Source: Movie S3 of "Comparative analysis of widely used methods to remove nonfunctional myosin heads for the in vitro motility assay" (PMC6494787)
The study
The authors use purified rabbit fast skeletal muscle proteins, with no cells, to compare two ways of dealing with ATP-insensitive ("dead") myosin heads: affinity purification of the motor fragment heavy meromyosin (HMM), or covering the surface-bound motors with unlabelled "blocking actin".

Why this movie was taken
It is a representative assay of the blocking actin condition. HMM, not affinity purified, was adsorbed to trimethylchlorosilane-coated glass, incubated with 1 µM non-fluorescent actin, then washed with MgATP. Rhodamine-phalloidin-labelled actin filaments (white on black) and assay solution containing 1 mM MgATP were then added. HMM and blocking actin are not visible. Single panel, fluorescence, 28.4 °C, field 133.3 x 133.3 µm; 100 frames at 4.98 frames per second (about 20 s if that is the recording rate).

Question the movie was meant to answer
With blocking actin present, what fraction of the labelled filaments move, and how fast do they slide?

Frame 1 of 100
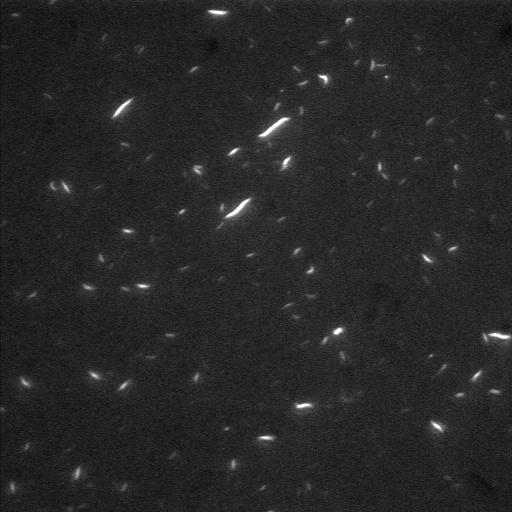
Rabbit fast skeletal HMM, the two-headed, soluble motor fragment of myosin, is fixed to the glass and pulls on actin filaments stabilised by labelled phalloidin. In a working head, ATP binding releases actin, hydrolysis re-primes the lever arm, and rebinding with phosphate release drives the stroke; MgADP then leaves and the cycle repeats. Many heads acting in turn slide a filament along its axis, barbed end trailing. Heads that cannot release actin with ATP act as tethers, resisting sliding, pinning filaments or helping to break them. The unlabelled actin should occupy those heads, while the MgATP wash frees blocking actin held only by active ones. The experiment asks whether enough dead heads are masked for labelled filaments to slide freely.

About a hundred filaments lie at the surface, in many orientations with no common alignment. Most look about 2–3 µm long, with a few near 8–10 µm. Any filament that slides during the exposure is drawn out and dimmed, so the short, faint ones may really be 1 µm or less. Signal per length is similar in medium and long filaments, so the brightest need not be bundles. Short filaments could reflect shearing during handling or severing between active and dead heads; one frame cannot separate these. Gently bent filaments fit attachment at several points but do not prove sliding, so the moving fraction and speed remain unknown.

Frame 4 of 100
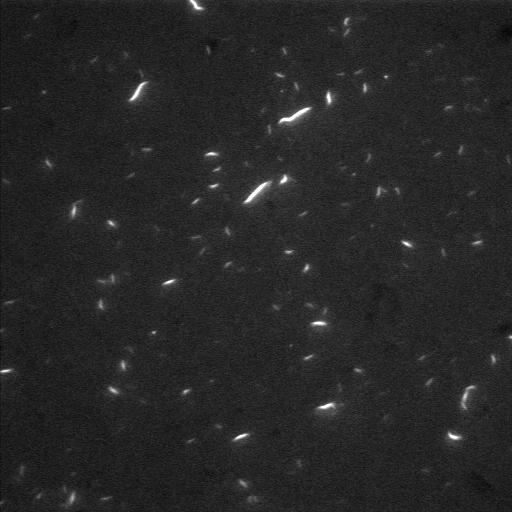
The HMM heads are now clearly driving most labelled filaments. They slide along their own axes in many directions, some toward opposite sides of the field, so flow cannot explain the motion. Three long filaments and several short ones each advance about 6 µm in 0.6 s, roughly 10 µm/s at the stated frame rate, without obvious pauses. In other fast-skeletal HMM assays, such speeds mean heads detach quickly with ATP and little drag remains. Similar speeds in long and short filaments fit this: long ones cross more heads, so abundant tethers should slow them most. That suggests the dead heads are largely masked, though this movie alone cannot compare the unblocked state.

The long filaments bend as they advance, with the rear entering curves the front has made, as expected when heads guide each segment. One short filament in the left half does stop: it slides in and halts by frame 3, probably on an unmasked dead head. It contracts to a compact spot with nearly the same total signal, because it no longer moves during the exposure. A few fainter specks stay put and may be pinned fragments. The new curved filament near the right edge is probably several short filaments meeting, not growth. No breakage is evident.

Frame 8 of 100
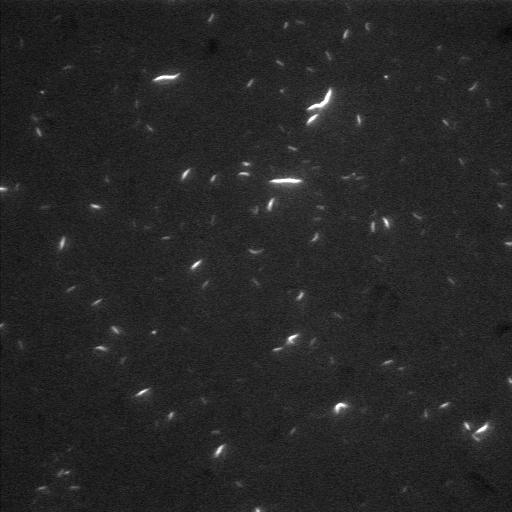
The HMM surface keeps sliding filaments at about 9–11 µm/s: two long filaments each advance roughly a full length in 0.8 s, so their rears now sit where their fronts were. In each of two close encounters, a long filament and a short one pass nearly antiparallel without visibly stalling. Each filament's own polarity therefore sets its direction. HMM is known to be flexible, so randomly oriented molecules can probably swivel to pull either way. One long filament's tip bends as it passes, perhaps deflected by contact or by thermal searching before the next head binds.

The curved cluster near the right edge separates into short pieces moving different ways, supporting chance meeting, though breakage cannot be excluded. A bright filament in the lower part of the field instead curls into a compact spot and reopens as a hook, with little net progress. A remaining tether may hold its front while heads push behind; a tight turn or overlapping filaments are also possible. Several specks stay fixed, a small nonmoving minority.

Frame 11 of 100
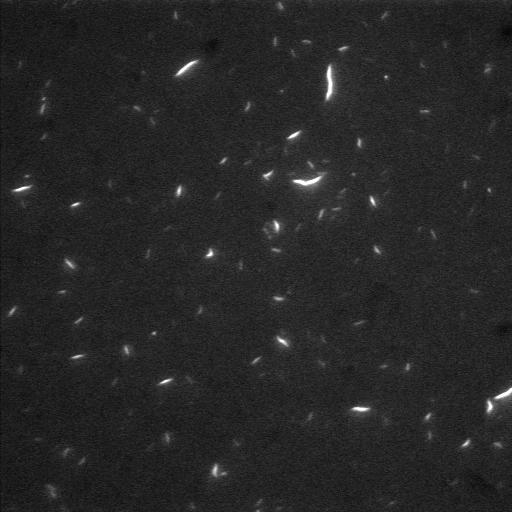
HMM frees the curled filament from the last note: it straightens within about 0.2 s, then slides away at about 9 µm/s, close to the speed of its neighbours. That weakens the idea of a lasting dead-head tether. A weak or brief attachment could have been torn free by the pulling heads, but a tight turn fits equally well. A second filament, left of it and higher up, supports turning: it folds into a small hook, then straightens and leaves on a new heading. Phalloidin-actin is known to be too stiff to bend this sharply often by thermal motion alone, so heads pushing the rear while the front is deflected or briefly held probably supply the bending force.

The three long filaments still advance about 6 µm in 0.6 s, roughly 10 µm/s, and the central one curves behind its turning tip without slowing or visibly breaking. Another long filament slides in from the right edge, so its lengthening is entry, not growth. Only a few specks remain fixed, consistent with effective masking of dead heads.

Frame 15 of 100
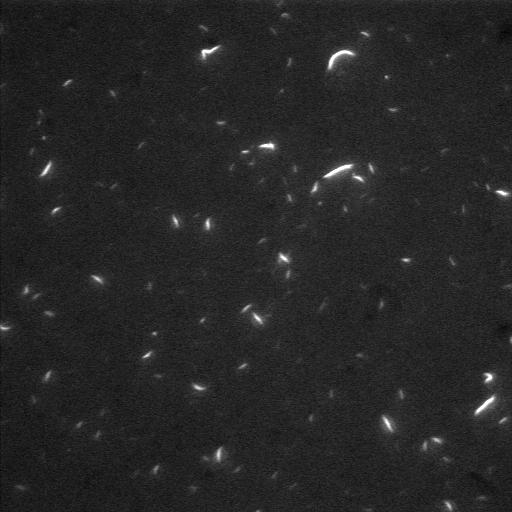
The HMM surface steers long filaments two ways while sliding stays fast. The upper-right filament's leading tip turns roughly 90°, and the body follows it into a smooth arc; its rear still advances about 8 µm in 0.8 s, and its length is kept. The upper-left filament instead kinks into a zigzag: its rear covers about 8 µm but its front nearer 7 µm, so its end-to-end distance shrinks. Heads behind probably push it into compression against weak resistance ahead, perhaps an unmasked dead head or uneven motor density, yet the front never stops.

Near the right edge, the entering long filament meets a bright short one, and they separate; the short one then curls into a hook. The central long filament holds its length, so the piece near its rear is probably a crossing neighbour, not a broken end. A few specks remain fixed, so strong tethers still appear rare.

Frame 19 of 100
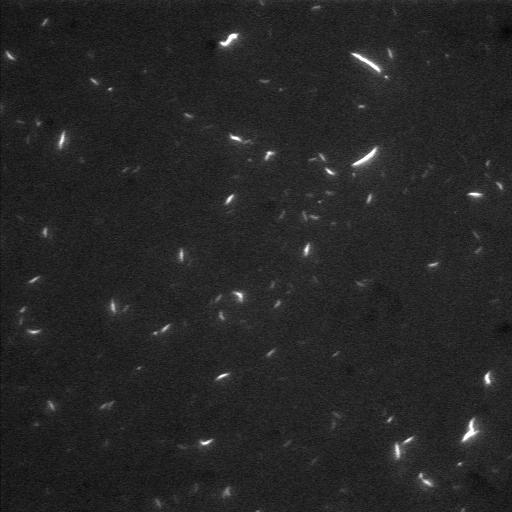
The HMM surface still drives most filaments at about 10 µm/s, but some now show where sliding is hindered. The upper-left zigzag filament becomes smoother, then compresses into an S; its front and rear both advance only 5–6 µm in 0.8 s (about 7 µm/s), while the upper-right and central filaments cover about 8 µm. Slower sliding over several frames fits continuing drag, perhaps from unmasked dead heads, better than one brief snag. Farther left, a short filament slides in and stops by frame 16, contracting to a fixed spot. A dead head could hold it, since a short filament has few active heads to pull it free.

Near the right edge, the hooked filament sweeps round a loop about 2 µm across, making roughly one turn in a second, and ends within about 1 µm of where it began. A tethered front could make the driven rear circle, but free sliding around a tight loop would also leave little net progress. It would be wrong to count it as stopped.

Below it, a short filament meets the long one, forming a Y by contact rather than branching. The central filament and a short one pass in opposite directions at full speed, so contact alone need not slow them.

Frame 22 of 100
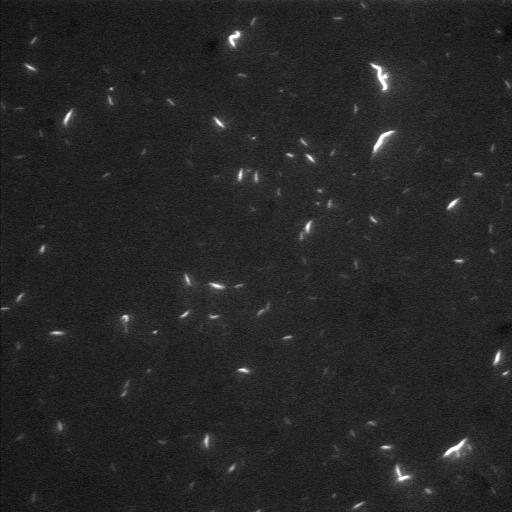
The HMM surface still slides most filaments at about 10 µm/s, and it clears one suspected tether while another obstruction deepens. The hooked filament near the right edge straightens and leaves at full speed, about 6 µm in 0.6 s, so tight turning or a brief hold explains its delay better than a lasting dead-head bond.

The upper-left S filament does the reverse: it collapses into a compact body and reopens as a hook with almost no net progress. After its earlier slowing, resistance at its front, probably from unmasked heads, is more plausible, though looping remains possible.

The upper-right filament's tip turns sharply at a fixed speck and its body kinks there, while its rear keeps advancing at about 10 µm/s. The speck may mark locally bound actin that deflects it; a short filament arriving there may contribute. In the centre, an L-shaped figure resolves into two short filaments sliding apart. A broken filament's pieces would share one polarity, so crossing is likelier than severing.

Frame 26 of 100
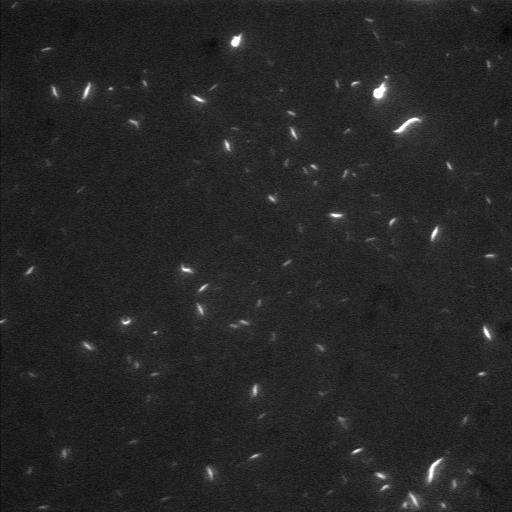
The HMM surface now winds a second long filament into a coil while its neighbours slide freely. The upper-right filament's front hooks, closes into a ring about 3 µm across, then packs into a compact body as the rear feeds in past the fixed speck within 0.8 s. Heads along the rear therefore still cycle while forward progress fails. A tethered front, probably on unmasked dead heads, could cause this, but a tip turning back along its own body could spiral too. The coil's brightness reflects overlapping layers, not added actin.

The upper-left filament folds and recoils within about 1 µm of its place, strengthening the case for a lasting hindrance. A short filament in the left half circles instead: its curved body turns round a loop about 2 µm across, with no net progress although its heads keep driving it. In simulations, a motor-driven filament pinned at one end also rotates [PMC12056559], but no pin is visible here. The short filament that stopped upper left is still a fixed spot.

The central and lower-right long filaments still advance about 8 µm (10 µm/s), so ATP supply and motor activity have not failed; the trouble is local. The Y near the lower right comes apart, confirming contact rather than branching.

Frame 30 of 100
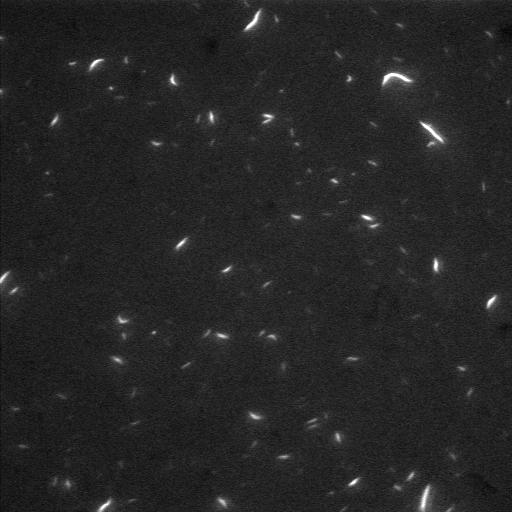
The HMM surface frees both coiled long filaments, showing that the two most obvious hindrances were reversible. The upper-right coil opens into a ring with a straight arm running back past the fixed speck. The ring then empties, and within about 0.4 s the filament becomes a bent rod whose front slides away at about 9–10 µm/s. With polarity fixing direction, its leading tip probably turned back along its own body and pulled the rest out, favouring spiralling over a lasting front tether.

The upper-left filament straightens and then slides off toward the top at about 9–10 µm/s. That corrects my case for a lasting hindrance: any dead-head bond there broke or was brief, and looping could explain the lack of progress.

The third long filament, below the old coil, arches and turns sharply without a comparable stall, while the lower-right one keeps about 9 µm/s. In the left half, one short filament keeps circling within about 2 µm of its place, so a pinned tip or a tight loop remains possible there, but its motors have not stopped. The two short filaments that halted earlier in the left half stay fixed spots, and the fainter specks do not move.

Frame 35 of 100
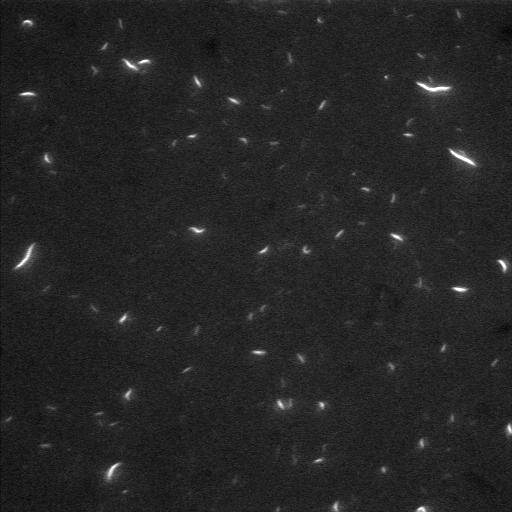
The HMM surface releases two short filaments that had been held for seconds. Both were fixed spots in the left half, one held for about 3 s and one for about 6 s. Each stretches back into a streak as it slides away, the longer-held one at close to full speed by frame 35. The attachment was therefore reversible; one or a few dead-head bonds that finally gave way could explain it.

A long filament slides straight across the upper-right speck: the arched filament straightens and advances about 9–10 µm in 1 s, exposing the still-fixed speck behind it. This weakens my idea that the speck deflects filaments. It could be a labelled fragment held by dead heads and masking them, as blocking actin should. The long filament below it keeps about 10 µm/s.

In the left half, the circling filament straightens at the end of the interval, so it has not been permanently trapped. Near the centre-left, another runs freely, then hooks and makes little progress, perhaps beginning a turn or a brief hold. Two upper-left filaments slide head-on at about 9 µm/s and now meet in a V; the outcome is not yet visible. Long filaments entering at the left and leaving at the top change the visible population without implying growth or detachment.

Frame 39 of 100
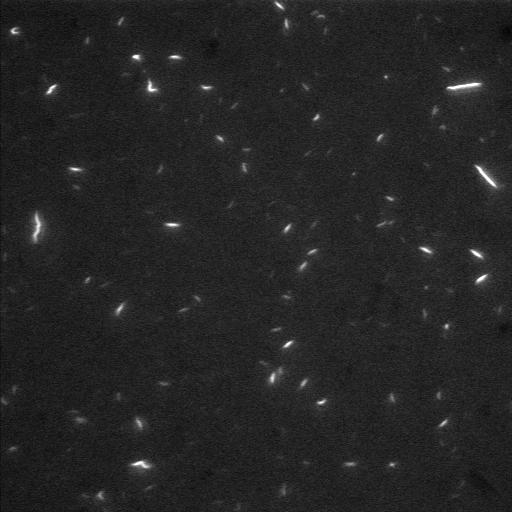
The HMM surface resolves the upper-left head-on meeting unequally, though its motors keep working. One filament slides out of the V and covers about 8 µm in 0.8 s before its tip bends into an L. The other folds at contact, then stays within about 1 µm for 0.6 s. Working heads under the first filament rule out a loss of ATP. The second was probably deflected into a tight fold, or briefly held by an unmasked head nearby; contact alone did not stall earlier pairs.

Other bends cost little progress. A hooked filament near the centre opens and leaves at 10–11 µm/s. The long filament at the left becomes wavy, yet both ends advance about 8 µm, suggesting uneven drive along it without net drag. Both upper-right long filaments straighten at about 10 µm/s.

A short left-half filament compacts and reopens within about 3 µm, and the specks stay fixed, so hindrance remains local and rare.

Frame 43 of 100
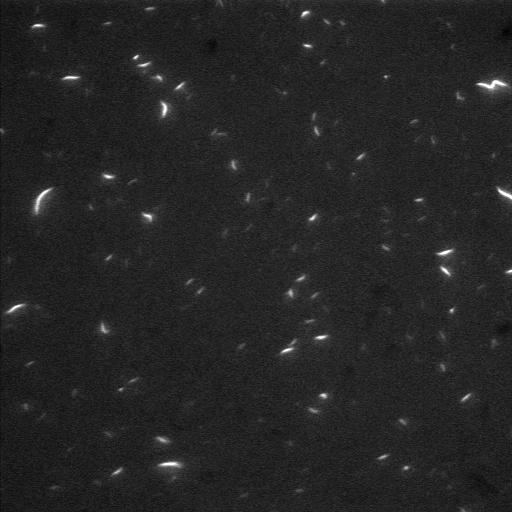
The HMM surface breaks the filament that folded at the upper-left meeting. A shorter piece slides away at about 9 µm/s and a compact labelled piece stays at the fold. The site was dark before the filament arrived, and the two pieces together carry about as much signal as the intact filament, roughly 60% in the departing piece. The spot is therefore a piece of the filament, not a fragment already fixed there. Working heads probably pulled one part while unmasked dead heads gripped the other, and the tight bend strained the actin between them; the break itself is seen, but the grip is inferred. In other HMM assays, motor activity is known to fragment sliding filaments [PMC7948409]. The former partner slides on from its L shape unharmed.

The upper-right long filament shows brief compression. Its front slows to about 6 µm/s for 0.4 s while its rear is pushed on at 7–10 µm/s, so the body kinks behind the tip; the front then recovers to about 10 µm/s. Brief resistance at the front or uneven drive would fit.

Elsewhere, the wavy left filament smooths into an arc at about 10 µm/s, and the known specks stay fixed.

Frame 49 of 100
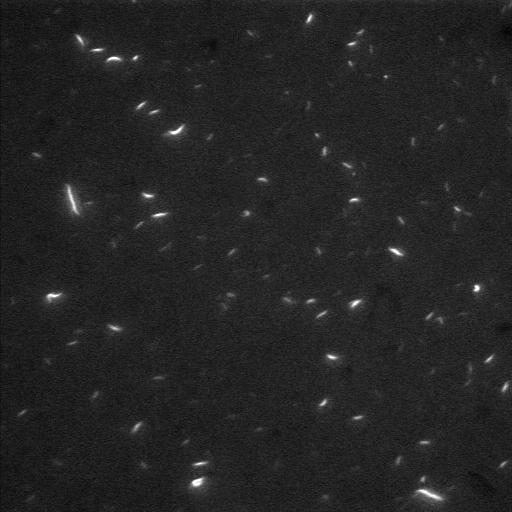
The HMM surface can steer a filament through a near right-angle turn at no cost in speed. The long left filament's front turns at one site and its body threads through that stationary corner, with front and rear each covering about 12 µm in 1.2 s (10 µm/s). The bent body stores elastic energy but leaves net drive intact.

Two shorter filaments to its right fold and leave at about 10 µm/s on new headings; one nearly reverses. The motors did not switch direction: each filament's polarity is fixed, so its leading end must have swung round. A third, lower-left, reshapes in place for about a second, then straightens and starts away, arguing against a permanent tether there.

Along the bottom, a filament zigzags and packs into a compact body with little progress in the last 0.4 s, and another at the right also slows as it folds. Each could be a brief tether or a tight loop. The broken piece left at the upper-left fold stays fixed while another filament slides closely past it, as expected if dead heads hold that piece alone and the surface around it still works.

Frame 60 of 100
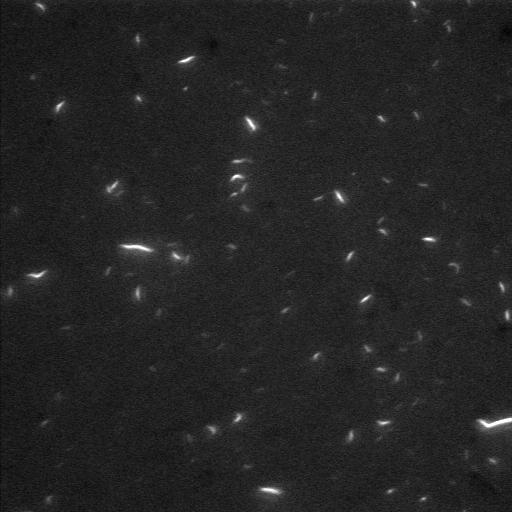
The HMM surface releases both filaments that were folding last time, and also the broken piece at the upper-left fold. The bottom filament has opened from its compact body within 0.4 s, and the right one straightens; both then slide at about 9–10 µm/s. The broken piece, held for about 2.5 s, slides off near frame 53 as a short streak, so its actin still works as a track. At the left, another filament curls into a C and compacts, then leaves on a new heading at about 10 µm/s.

The long left filament takes a second bend at full speed: front and rear each cover about 22–23 µm in 2.2 s (10 µm/s), with length kept. This matches the speed near the start, so after about 12 s neither ATP depletion nor ADP build-up is visibly slowing the heads.

Attachment turns over meanwhile. The upper-right speck vanishes from its site near frame 50, whereas short filaments slide in and stop near the bottom edge and in the upper middle, contracting to fixed spots. The upper-middle one joins a fainter speck that has not moved. Some dead heads probably remain able to catch actin briefly. A brief Y near the centre comes apart, again contact rather than branching. The lower-right long filament exits at the bottom; another enters at the right, kinking near its front, perhaps from local drag.

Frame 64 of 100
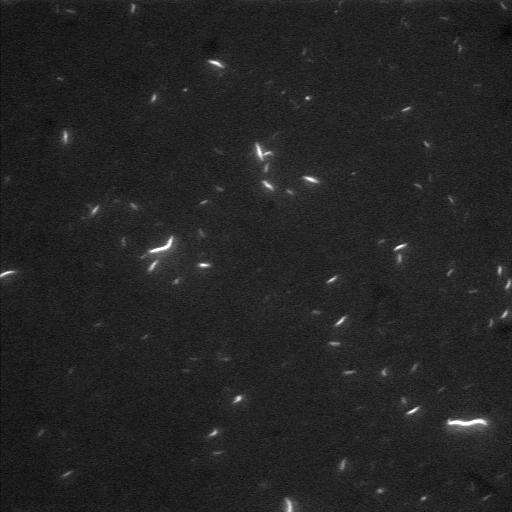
The HMM surface keeps most filaments sliding at about 10 µm/s despite crowding. In the upper-centre cluster, a short filament crosses beneath a bent neighbour and comes out the other side, each covering about 8 µm in 0.8 s. Just above, two filaments reach a new T at similar speeds. Their heads evidently keep cycling through contact.

The long filament left of centre briefly buckles: its front slows to about 6 µm/s while its rear continues at about 9, so the body bends into an L. Weak drag on the front, or heads steering it into a turn, would fit. The long filament entering at lower right stays wavy but advances about 8 µm, weakening my suggestion of local drag at its kink.

Two short filaments are newly hindered. One in the upper middle stops as a bright, compact spot and stays within about 1 µm. It looks shorter because it no longer moves during the exposure, and so short a filament is hard to bend into a loop, so a brief dead-head hold is more likely. Another, lower left of centre, reshapes in place and could be held or looping. The two spots that stopped earlier, in the upper middle and near the bottom edge, remain fixed.

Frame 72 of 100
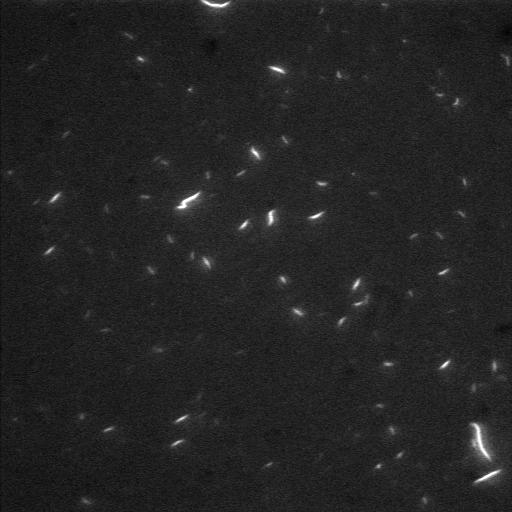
The HMM surface reverses its longest filament without reversing its motors. At lower right, the leftward-sliding filament's front stops advancing and the body shortens into a thick, bright rod; about 0.8 s after the last note an end emerges on the opposite side, turns downward, and the rest follows. With polarity fixing direction, the leading tip probably swung back along its own body, though brief front resistance may have started the turn. This revises my earlier view that its waviness carried no sign of hindrance.

Both short filaments I suspected were held leave at about 10 µm/s, so neither had a lasting dead-head tether. In the upper-centre cluster, filaments meet, cross and separate, covering 16–17 µm in 1.6 s. The long filament left of centre turns smoothly, then its front slows to about 8 µm/s while the rear nears 10, kinking it near the rear; uneven drive or mild drag would fit.

Near the bottom edge, the short filament that stopped about 3.4 s ago starts away at the end of the interval, so its hold was temporary too. The upper-middle spot that stopped about 3 s ago stays beside its fainter, fixed neighbour. Holding of short filaments therefore lasts for seconds but remains rare.

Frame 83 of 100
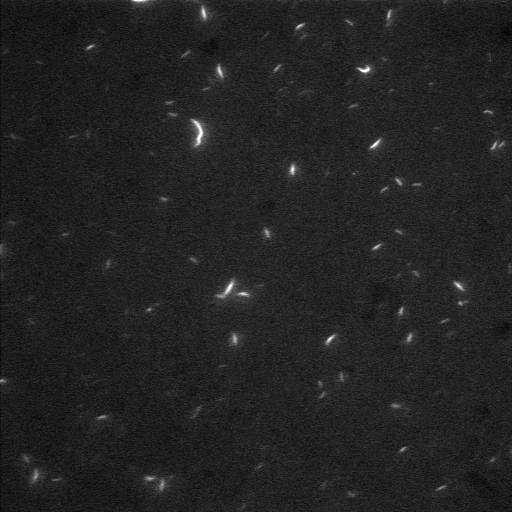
The HMM surface carries a filament straight over a fixed speck without slowing, the clearest sign yet that this site adds little drag. The filament, coming from the centre, keeps about 10–11 µm/s before and after crossing, and the speck reappears behind it. The speck could be an actin fragment already occupying dead heads, which therefore cannot grab the passing filament, though the blocking itself is not visible. The second upper spot, farther left, is released: after being held for about 4.6 s, the short filament stretches back into a streak and slides away near frame 81. It had been caught, not permanently anchored. Another short filament, in the lower left, has just slid in and stopped.

The long filament left of centre swings its front one way, then the other, kinking near its rear, yet its front covers about 21–22 µm in 2.2 s (about 10 µm/s). Its earlier slowing was therefore brief. Two short filaments in the central cluster pass in opposite directions at full speed; one now meets a neighbour. The reversed long filament meets another in a V, and both leave at the right edge.

Near the top, a filament slides about 22 µm before curling into a hook, so late-movie speed shows no decline.

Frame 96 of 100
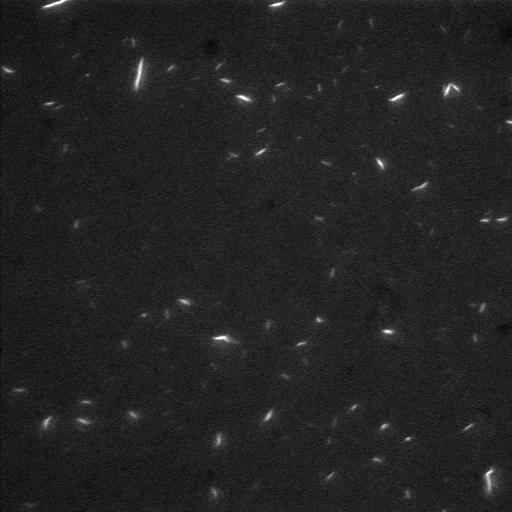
The HMM surface frees another folded filament: the hook near the top sweeps round a loop about 2 µm across, packs into a bright spot, and makes little net progress for about 1.2 s before it opens and slides away at about 10 µm/s. Its heads kept driving it throughout, so its delay fits a tight turn or a brief hold on an unmasked head, not a lasting tether.

In the central meeting, the brighter filament likewise folds for about 1 s, then the partners separate and slide on at about 9 µm/s. The long upper-left filament turns its leading end roughly 90° and its body follows at about 9–10 µm/s. Another enters at lower right and bends downward at similar speed.

At the right edge, two short filaments arriving on different headings line up and travel in tandem 4–5 µm apart. They look like severed pieces, but are a chance alignment of filaments with the same polarity direction.

Short filaments are still being caught. One slides in at lower right and stops by frame 88, contracting to a bright fixed spot; the one held in the lower left has stayed for about 2.6 s. Several faint specks also stay fixed. After about 19 s, motor speed is undiminished, and such attachment remains rare, consistent with effective blocking.

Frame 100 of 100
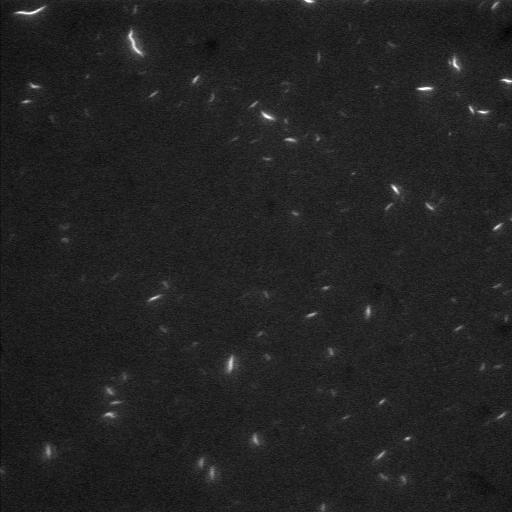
The HMM surface ends the movie as it began, sliding most filaments at about 10 µm/s: bright filaments in the upper centre and right each cover nearly 8 µm in 0.8 s. One below the centre turns about 90° downward, then continues at that speed. The upper-left long filament bends near its front while its rear advances about 9 µm, probably from uneven drive.

Two sharply bent shapes, one at upper right and a wavy one below it, each separate into two moving pieces. In both cases two separate filaments had slid in and met, and each continues along its own heading, so these are crossings rather than breaks.

In the lower left, a short filament held for nearly 3 s slides away. The brighter, very short filament at lower right stays fixed, as do several faint specks. It slid in before it stopped, so it is a caught filament, and some dead heads probably remain exposed; the faint specks could instead mark actin already masking such heads. Fixed objects are still few, about one in twenty or fewer, and speed has held for 20 s. This is consistent with effective blocking, though only an unblocked control could prove it.

